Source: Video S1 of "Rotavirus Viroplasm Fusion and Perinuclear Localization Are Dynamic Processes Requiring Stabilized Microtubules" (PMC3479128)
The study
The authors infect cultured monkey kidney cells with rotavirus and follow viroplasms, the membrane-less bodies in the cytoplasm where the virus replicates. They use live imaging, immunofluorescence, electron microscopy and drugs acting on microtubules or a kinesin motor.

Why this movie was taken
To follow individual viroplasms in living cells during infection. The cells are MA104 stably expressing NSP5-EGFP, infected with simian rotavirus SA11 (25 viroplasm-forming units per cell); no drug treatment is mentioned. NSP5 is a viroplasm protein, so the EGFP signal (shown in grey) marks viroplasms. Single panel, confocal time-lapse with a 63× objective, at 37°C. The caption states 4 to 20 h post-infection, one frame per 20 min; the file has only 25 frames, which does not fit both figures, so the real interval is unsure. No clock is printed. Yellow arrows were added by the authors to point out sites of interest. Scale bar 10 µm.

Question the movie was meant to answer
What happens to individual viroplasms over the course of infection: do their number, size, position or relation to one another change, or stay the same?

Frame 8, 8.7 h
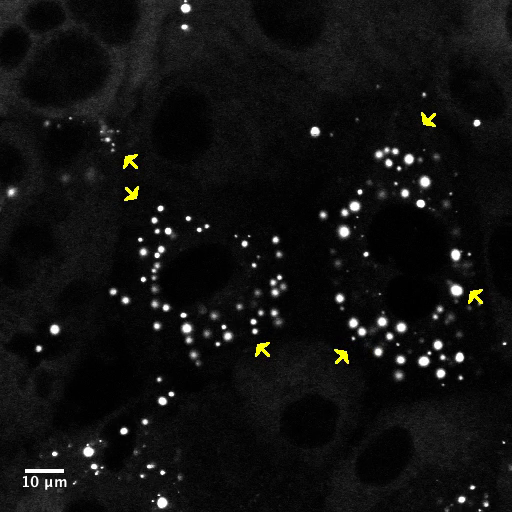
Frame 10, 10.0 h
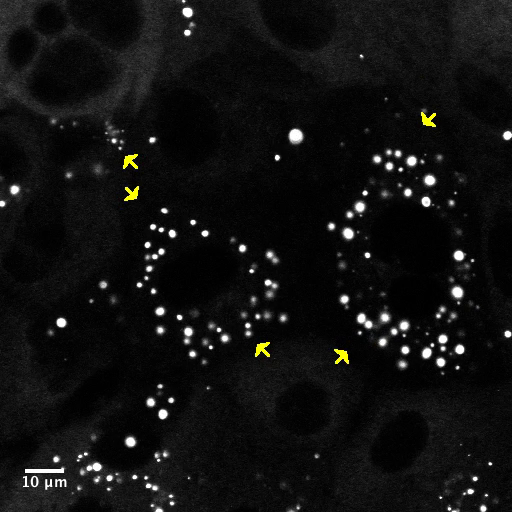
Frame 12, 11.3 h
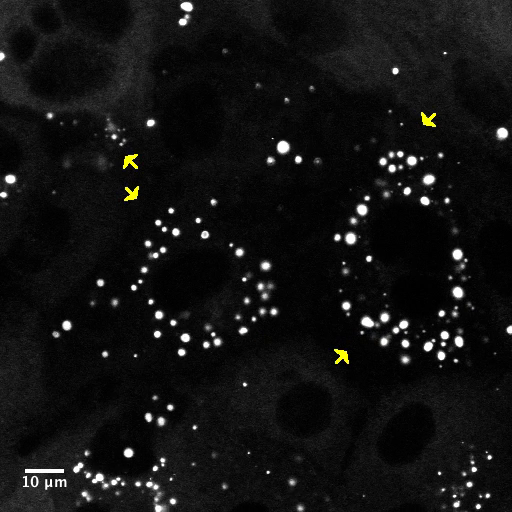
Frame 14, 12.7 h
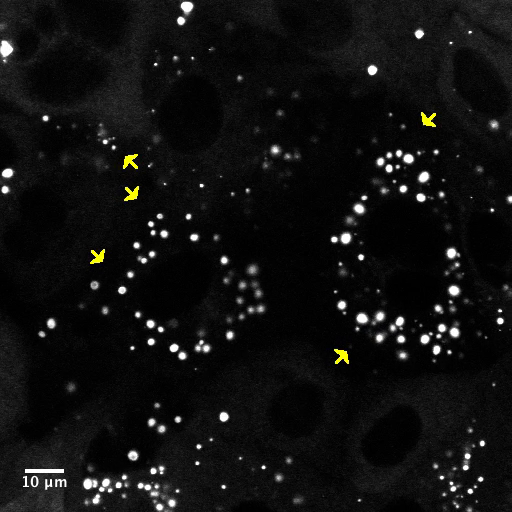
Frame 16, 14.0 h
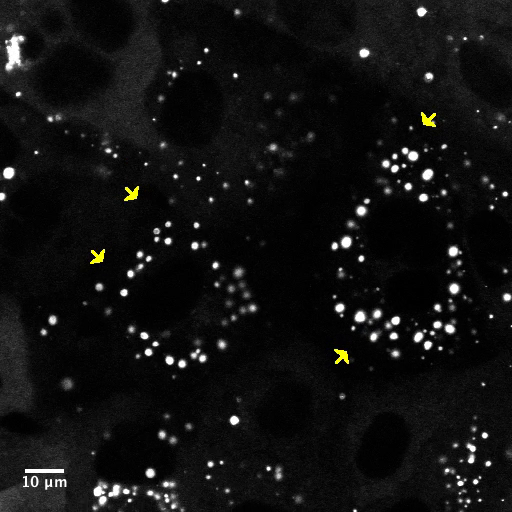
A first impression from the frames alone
One or a few large founder viroplasms come first, then a swarm of small ones appears as the founder fades. Frames: a single bright body stands alone above and between the two main cells at 8.7-10.7 h. Smaller bodies surround it at 10.7-11.3 h. It blurs at 12.0 h, and by 13-15 h a loose swarm of dim small bodies occupies the same place. The cell below shows a similar order (solitary bright body at 12.7-14.0 h, specks and no comparable body by 15.3 h). So does the upper-right cell (bright bodies at 12.0-14.7 h, many specks from 15.3 h). The early-infected cells did the opposite: many small bodies, then fewer large ones. Inference: a first site started by one particle may supply RNA and protein for secondary sites, or may partly dissolve or fragment and feed them. The notes treat these events as separate late assembly and do not link them. Each founder could instead have left the focal plane while new bodies formed independently.

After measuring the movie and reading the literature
First big viroplasm shrinks as small ones appear
In 3 of the 7 late-starting rotavirus-infected cells examined in one movie, a large virus factory that had grown early shrank to about a quarter of its visible area while many small factories appeared elsewhere in the cell; whether its material feeds them is untested.

Three limits come first. There is one focal plane, the large bodies are saturated, and nothing labels founder material, so focus cannot be fully excluded and transfer cannot be tested. The event is clear in 3 of 7 late cells of this movie and in 0 of 3 of Video S2.

Rotavirus builds replication factories, viroplasms, from NSP5 and NSP2. The published course is many small ones that move inward, fuse and grow, and the two early cells here follow it. Some later cells do not. Above the main pair, one body grows to about 3.6 µm by frame 10. Other bodies then appear, 8 by frame 12 and 21 by frame 17, while the founder halves in diameter by frame 14. It stays visible to frame 23. Below, a founder shrinks from 9.6 to 5.0 pixels between frames 15 and 20 while other bodies rise from 0 to 12. An upper-right founder falls from 11.3 to 4.8 pixels. A fourth, at the right edge, blurs and is not counted.

Five frames after peak these three keep 23-27% of their bright area; large mature-cell bodies keep a median of 81-94%. But the lowest mature values, 0.17 and 0.20, match the founders and were not inspected, and mature bodies were not selected at peak. General bleaching remains unlikely as the main cause.

Focus is the serious rival. Diffuse signal steps up at frame 17 in several regions, when two of the swarms first show, and in the first cell satellites dim with the founder. Against it, the first swarm starts earlier, counts climb afterwards, and two founders shrink steadily with a near-saturated centre.

New bodies lie mostly 5-15 µm away, which favours new nucleation over break-up. In-plane signal was roughly constant through the swap in the lower cell only; it fell in the other two. Redistribution, competition for NSP5-EGFP and independent later infection all remain open.

Counter-cases are real: lower-left and lower-right bodies do not clearly fade, a top-left body becomes a cluster, and Video S2 bodies grow or persist, with founder-first order clear in 1 of 3.

The paper's Fig. 2 contains these cells unmarked, and the passages read report movement and fusion only. Few-then-many viroplasms at low dose is known in fixed cells, and primary factories seeding others in reovirus and rabies. What was not found, in a limited search, is a rotavirus viroplasm shrinking as others appear. Unsaturated fast z-stacks with photoconverted founders would decide it.

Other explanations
1. Focus: the founder leaves the plane as the cell changes shape and small bodies come into it. For: one plane; A satellites dim with the founder at f12-16; D blurs; diffuse signal rises between f16 and f17 in lowmid (11 to 22), nucM1 (6 to 12) and the boxes of A, B, C, D and the mature cell, but not lowright (9 to 10), exactly when B and C swarms first show. Against: the A swarm starts at f11-13; C counts climb for three more frames; B and C1 shrink over 5-6 frames with a near-saturated centre. About 25% as the whole story.
2. Break-up or budding of the founder. For: some bodies 2-4 µm away. Against: many much farther, and no split seen, though the interval could hide one. About 15%.
3. Independent later infection makes the swarm, and competition for NSP5-EGFP shrinks the founder. For: late spread is plausible in this culture. Against: nothing in the movie. It shares the shrinkage with the main explanation but denies parentage; about 35%.
4. Bleaching or general decline. Against: median mature loss is only 6-19% in 5 frames. For: slow loss in mature cells and two low minima. About 5%.
5. Untagged viral NSP5 dilutes the tag. Could contribute, and could differ between NSP5-EGFP and NSP2-EGFP movies; about 10%.

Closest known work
Nearest: PMC3009706 (opened passages): fixed RRV-infected cells, 1.6 to 3.1 viroplasms per cell at MOI 0.1 at 2-4 h, nearly doubling every 2 h, small ones still arising later. Same: few, then many at low dose. Differs: no body followed, no shrinkage; argues that entering particles do not nucleate viroplasms. Left as new: an individual rotavirus viroplasm shrinking while new ones appear.
PMC5498545 (opened passages): an initial rabies Negri body ejects nucleocapsids that can form new factories. Same: founder then many. Differs: other virus, no comparable founder shrinkage in passages read.
PMC12413085 (opened passages): reovirus input factories move inward while seeding peripheral factories. Same: primary then secondary sites in a related virus. Differs: no shrinkage in passages read.
PMC8561643 (opened passages): rotavirus viroplasms are NSP5/NSP2 condensates exchanging protein, number following NSP5 level. Makes redistribution plausible; does not show it spontaneously.
PMC9925054, PMC11125917 (opened passages): RNA recruitment, and a review of growth and coalescence; no founder shrinkage found.
PMC13643503 (abstract only): reverse Ostwald ripening in BRD4 condensates; analogy only.

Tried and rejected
Duplicate or spliced frames: none, frame differences 7.7-11.8. Drift: 0-3 px per frame from f9 on. Bleaching as main cause: median mature loss too small, with the low minima noted. Founder vanishing: rejected, it persists smaller in A, B and C. General rule: rejected, 3 of 10 late cells. Diffuse signal as evidence of dissolution: not usable, because it rises at f17 in the mature cell as well. Protein conservation: untestable with saturated founders, and the box total held in B only. One script printed nothing and was rerun. S2 order was first counted as 3 of 3 and is corrected to 1 of 3.

